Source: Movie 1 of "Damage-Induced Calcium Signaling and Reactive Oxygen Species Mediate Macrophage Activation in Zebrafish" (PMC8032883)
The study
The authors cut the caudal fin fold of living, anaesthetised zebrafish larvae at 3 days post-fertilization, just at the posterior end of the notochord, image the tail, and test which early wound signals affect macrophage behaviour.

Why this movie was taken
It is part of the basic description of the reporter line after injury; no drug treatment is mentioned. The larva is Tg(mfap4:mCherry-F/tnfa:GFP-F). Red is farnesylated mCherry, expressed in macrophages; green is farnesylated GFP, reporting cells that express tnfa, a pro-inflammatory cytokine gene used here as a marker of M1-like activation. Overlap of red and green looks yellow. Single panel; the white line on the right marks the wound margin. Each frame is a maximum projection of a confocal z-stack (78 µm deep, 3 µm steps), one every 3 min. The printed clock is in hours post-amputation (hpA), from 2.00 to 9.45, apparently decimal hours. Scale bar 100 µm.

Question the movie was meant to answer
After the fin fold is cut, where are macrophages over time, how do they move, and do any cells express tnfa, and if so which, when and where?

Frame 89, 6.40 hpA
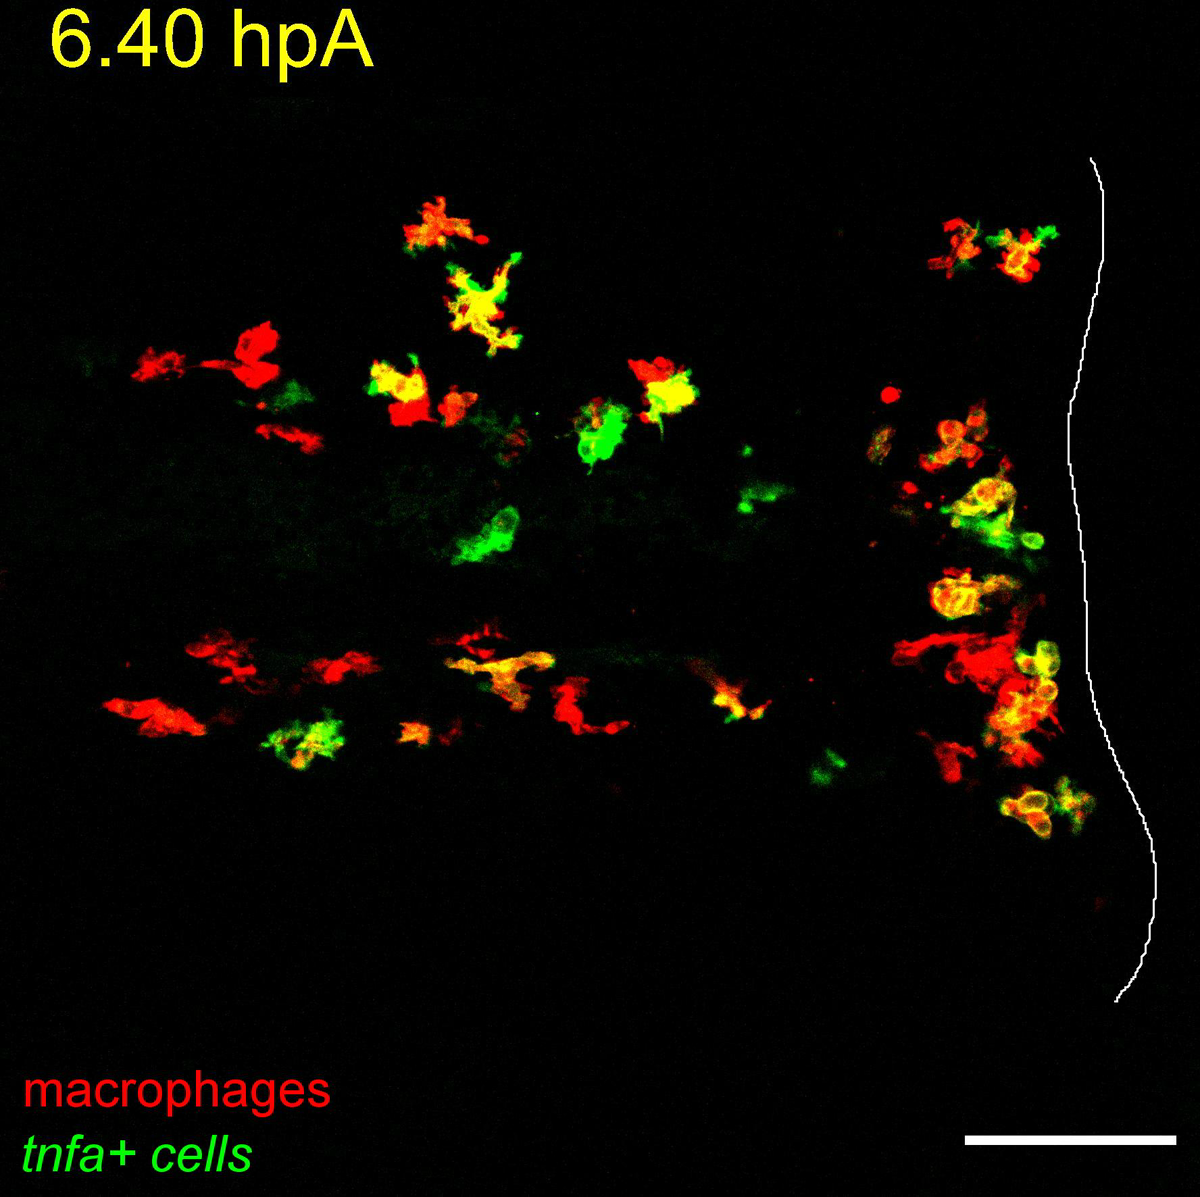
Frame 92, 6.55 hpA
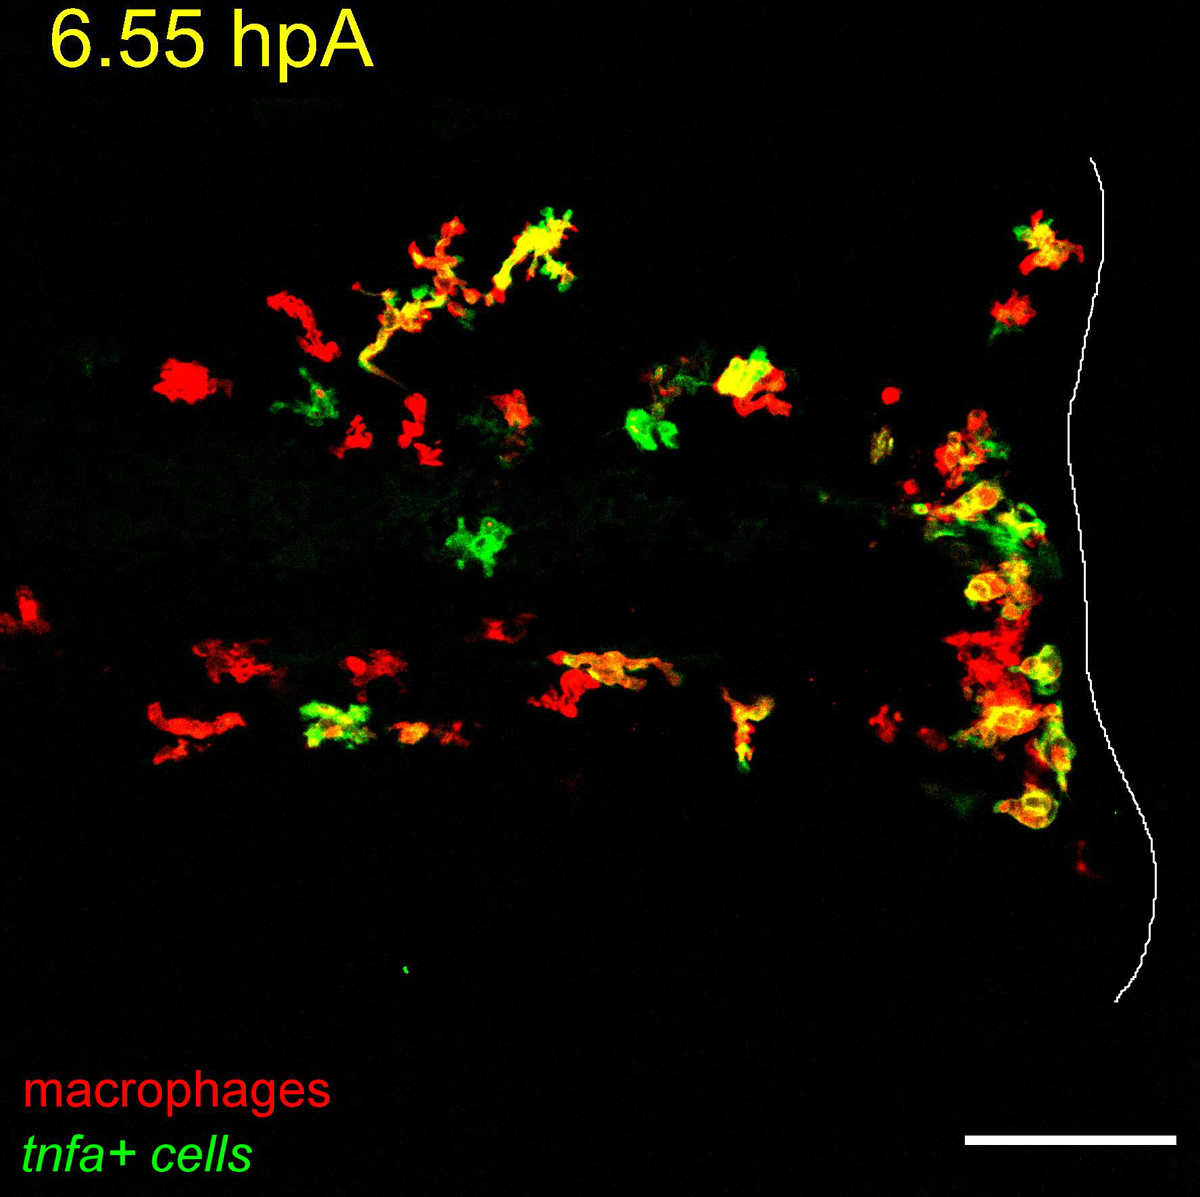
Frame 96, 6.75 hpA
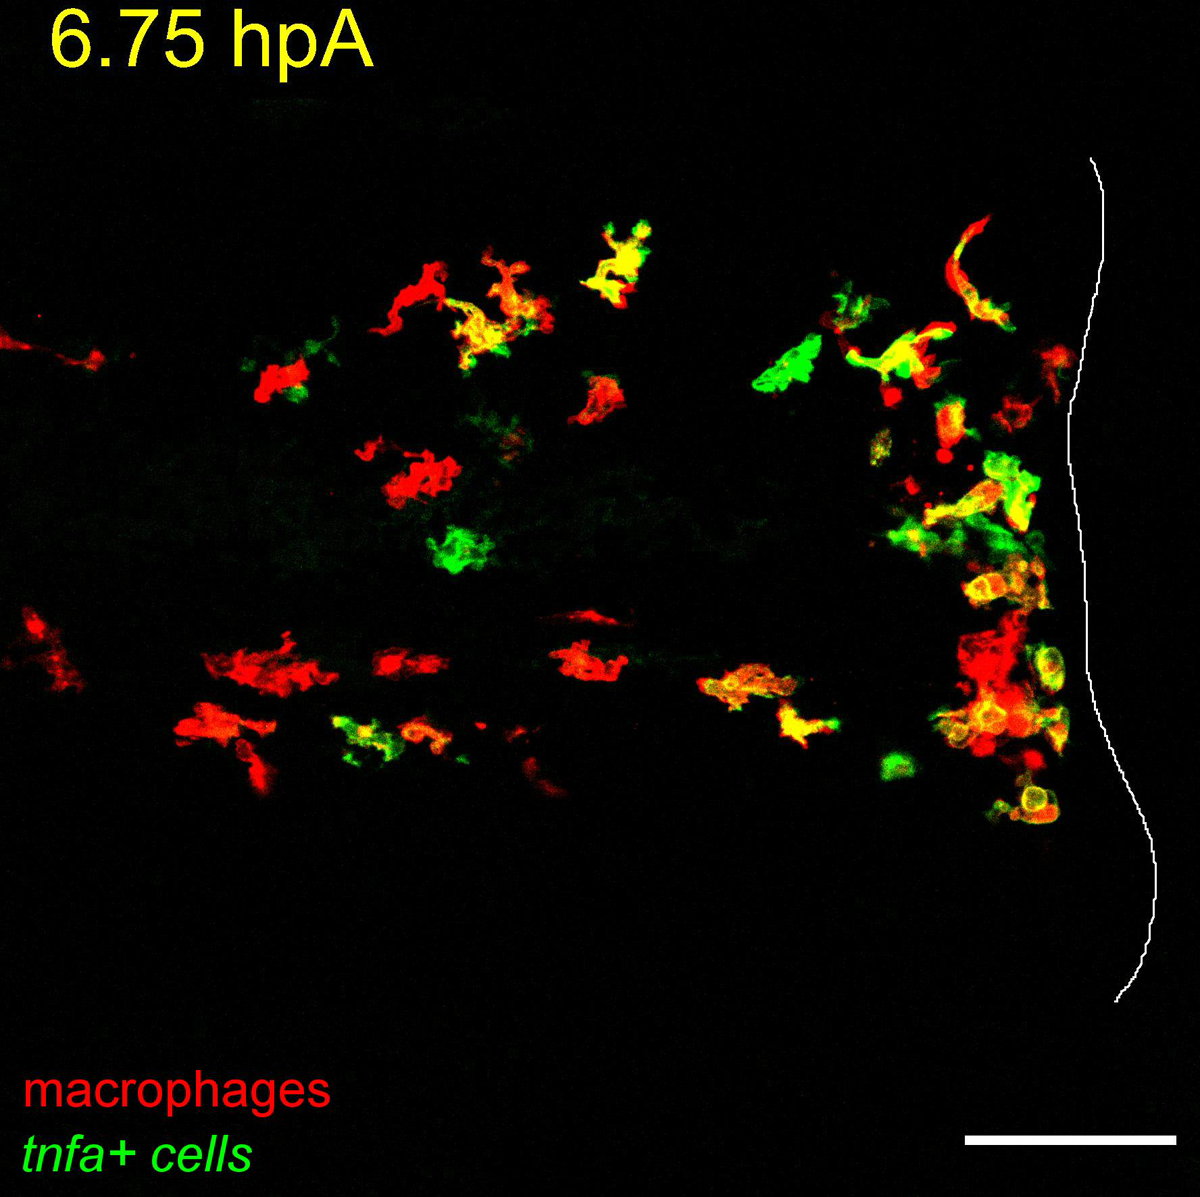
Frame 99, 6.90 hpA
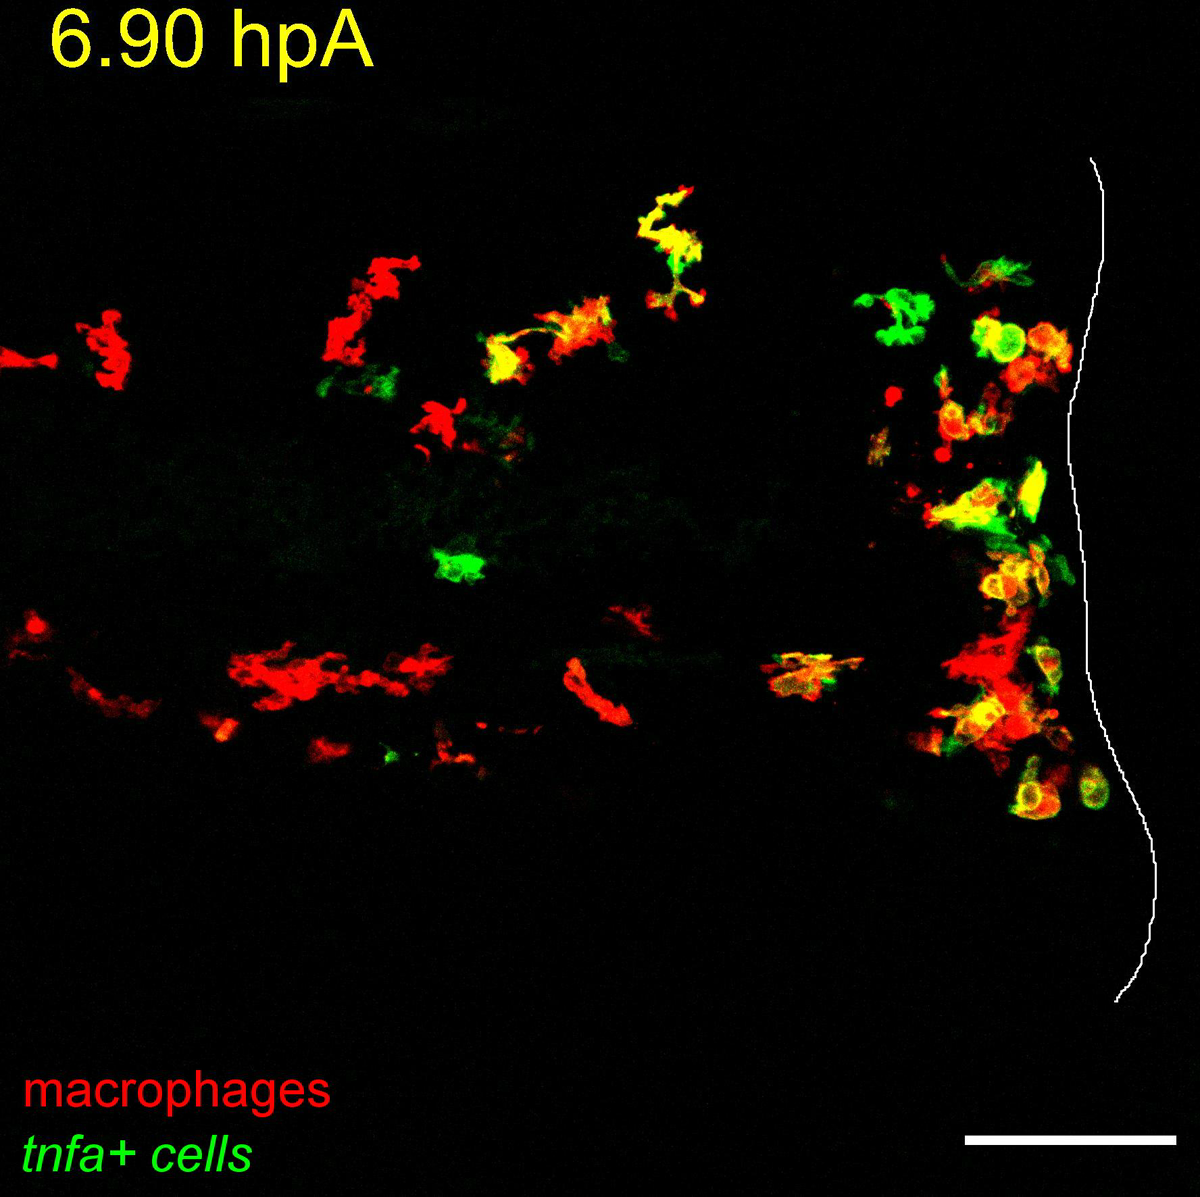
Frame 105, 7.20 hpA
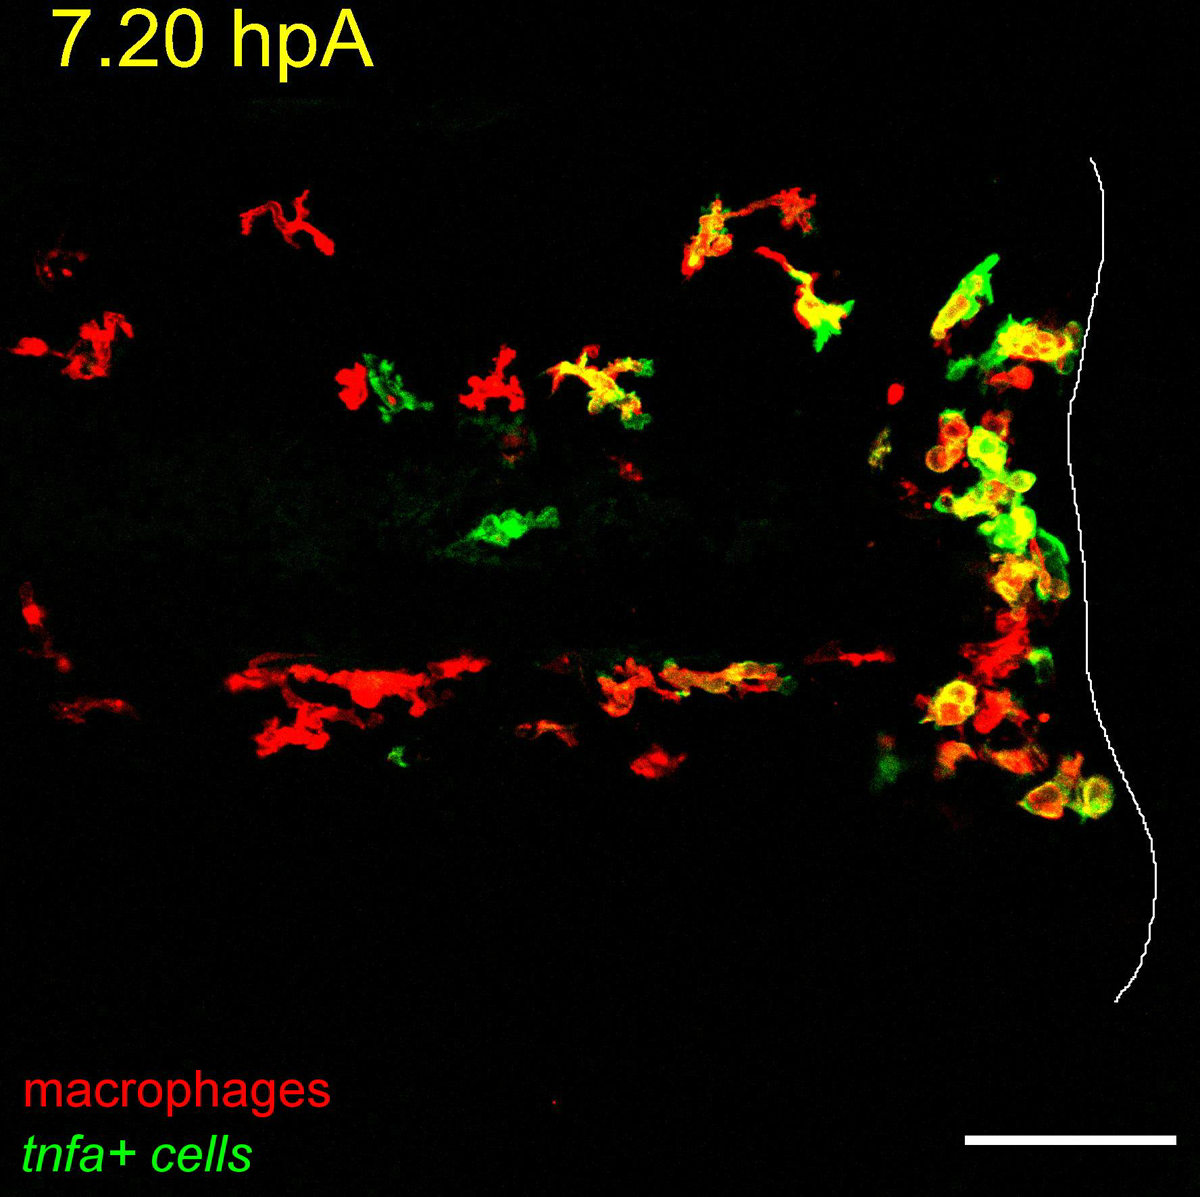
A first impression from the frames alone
A patch of tnfa-negative macrophages persists at the wound beside strongly positive neighbours. Seen: from about 6.0 to 8.35 hpA a dense patch of mCherry-rich macrophages without clear GFP-F stays at the cut, directly bordered by double-positive cells on both sides. Inference: more than two hours at the wound should allow visible GFP-F if being there were enough, so these cells may be refractory, of another origin, or receiving a different local signal. Cell turnover inside the patch could keep it negative without any one cell staying that long.

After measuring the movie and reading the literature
Some wound macrophages stay tnfa-reporter-negative beside positive ones
In one zebrafish larva, macrophages just below the body axis at the cut, including one nearly fixed spot followed for about two and a half hours, showed no inflammatory tnfa reporter above resting level while cells touching them glowed strongly.

The missing evidence comes first. This is one larva in maximum projection; there are no single sections, no live/dead mark, and the only other movie shows epithelial calcium. Cause, depth and repetition are therefore untested.

The patch itself is real. From about 6 hpA, mCherry-only macrophages enter from the left along the ventral trunk and gather just below the body axis at the cut. With the drawn wound line masked out, this band has the largest reporter-negative share of three wound bands in 47 of 48 frames, about half of its red area against 11-19% dorsally and 14-30% at the ventral tip, whatever green threshold is used. It is not purely negative: the other half carries green, and bright cells sit in and over its lower part.

Do the same cells stay? Mostly not shown. The negative mask decays from 0.71 overlap after 3 min to 0.32 after 2 h, and over 90 min it is no more persistent than the positive mask. The main mass visibly moves and reforms. One spot differs. At its dorsal corner a red-only body stays within a few pixels from frame 88 to 141, 2.65 h, overlapping its previous outline by at least 0.7 in 50 of 53 steps. Its green equals that of an unactivated macrophage at 2 hpA. A positive cell passes over it at frames 111-115, so unbroken identity there is inferred. Changing outline and internal holes favour a cell over debris, but two of the four long-lived negative blobs at the wound are static debris, so a corpse is a fair rival. Positive bodies stay as long, so persistence is not special to negative cells.

The likely explanation is ordinary. Negative macrophages at the wound are common: the authors' control groups range from about 27% to 75% tnfa-positive at 6 hpA, and in several only 3-8 of 20-29 recruited cells are positive. The ventral supply is about half negative. PMC5596562 already reports tnfa-negative macrophages in the cut fin from 6 hpA. Fig 1C shows this very patch without comment.

What remains is small: the patch's fixed place, and one spot that stayed negative beside bright neighbours for over two hours. The first reader's refutation, that each negative cell leaves or converts within an hour, is not met for that spot; the refractory, lineage and local-signal ideas stay open.

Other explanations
1. Turnover. For: mask overlap falls to 0.32 by 2 h and the upper mass reshapes at f104-123. Against: the fixed spot. About 60% as the main account of the patch area, compatible with the best explanation; not of the spot. 
2. Depth or pigment hides green (projection; melanophore stripes in other larvae). Against: red is saturated, and strongly green cells cross the same pixels at f111-115 and f142; those may be shallower. About 10-15%. 
3. The fixed spot is a corpse, debris or ingested mCherry. For: near-immobility; two other long-lived red-only blobs of four are static debris. Against: outline and holes change and red does not fade. About 25%. 
4. Several cells succeed one another in one fixed niche. For: positive cells overlie it at f111-115. Against: same position and overlap before and after. About 15%. 
5. Reporter lag: possible for short-stay cells; unlikely for 2.65 h, though no onset time was measured in this movie. 
6. Low tnfa hidden by display scaling: not excluded; the claim is only that green does not exceed resting cells. 
7. Separate lineage: untested.

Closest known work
Nearest: PMC5596562 (passages opened): same tnfa reporter with mpeg1 red, 3 dpf fin fold cut; tnfa-negative macrophages are in the fin from 6 hpA to 3 dpA, alongside tnfa-positive ones peaking at 6 hpA. Left as new here: only the position of the patch and the 2.65 h stay of one negative spot touching positive cells. 
PMC4521581 (passages opened): some recruited macrophages turn on the reporter from 3 hpA, others arrive already positive from 5 hpA; negative macrophages were faster than positive (1.09 versus 0.32 um/min), measured at later times. Differs: here a near-immobile negative spot. 
PMC12861901 (passages opened): wound macrophages include tnfa-positive and -negative subsets, probably coexisting; bulk RNA, no tracking. 
PMC6550045 (passages opened): 23.8% of recruited macrophages GFP+ at 4 hpa. 
PMC7604347 not opened (listed).

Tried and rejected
Scaling as the cause of the negative look for bright expression: rejected, touching cells are bright and the spot matches unactivated cells. Threshold choice: same regional order at G<12, 20 and 35. Wound line contaminating counts: found in a check, corrected in a check. Whole patch as the same cells: rejected. Patch as only debris: rejected, it reshapes and moves. Ventral wound generally negative: rejected, the ventral tip is mostly positive and other larvae vary. Negative cells staying longer than positive ones: not supported. Tracking every patch cell failed because red is saturated.

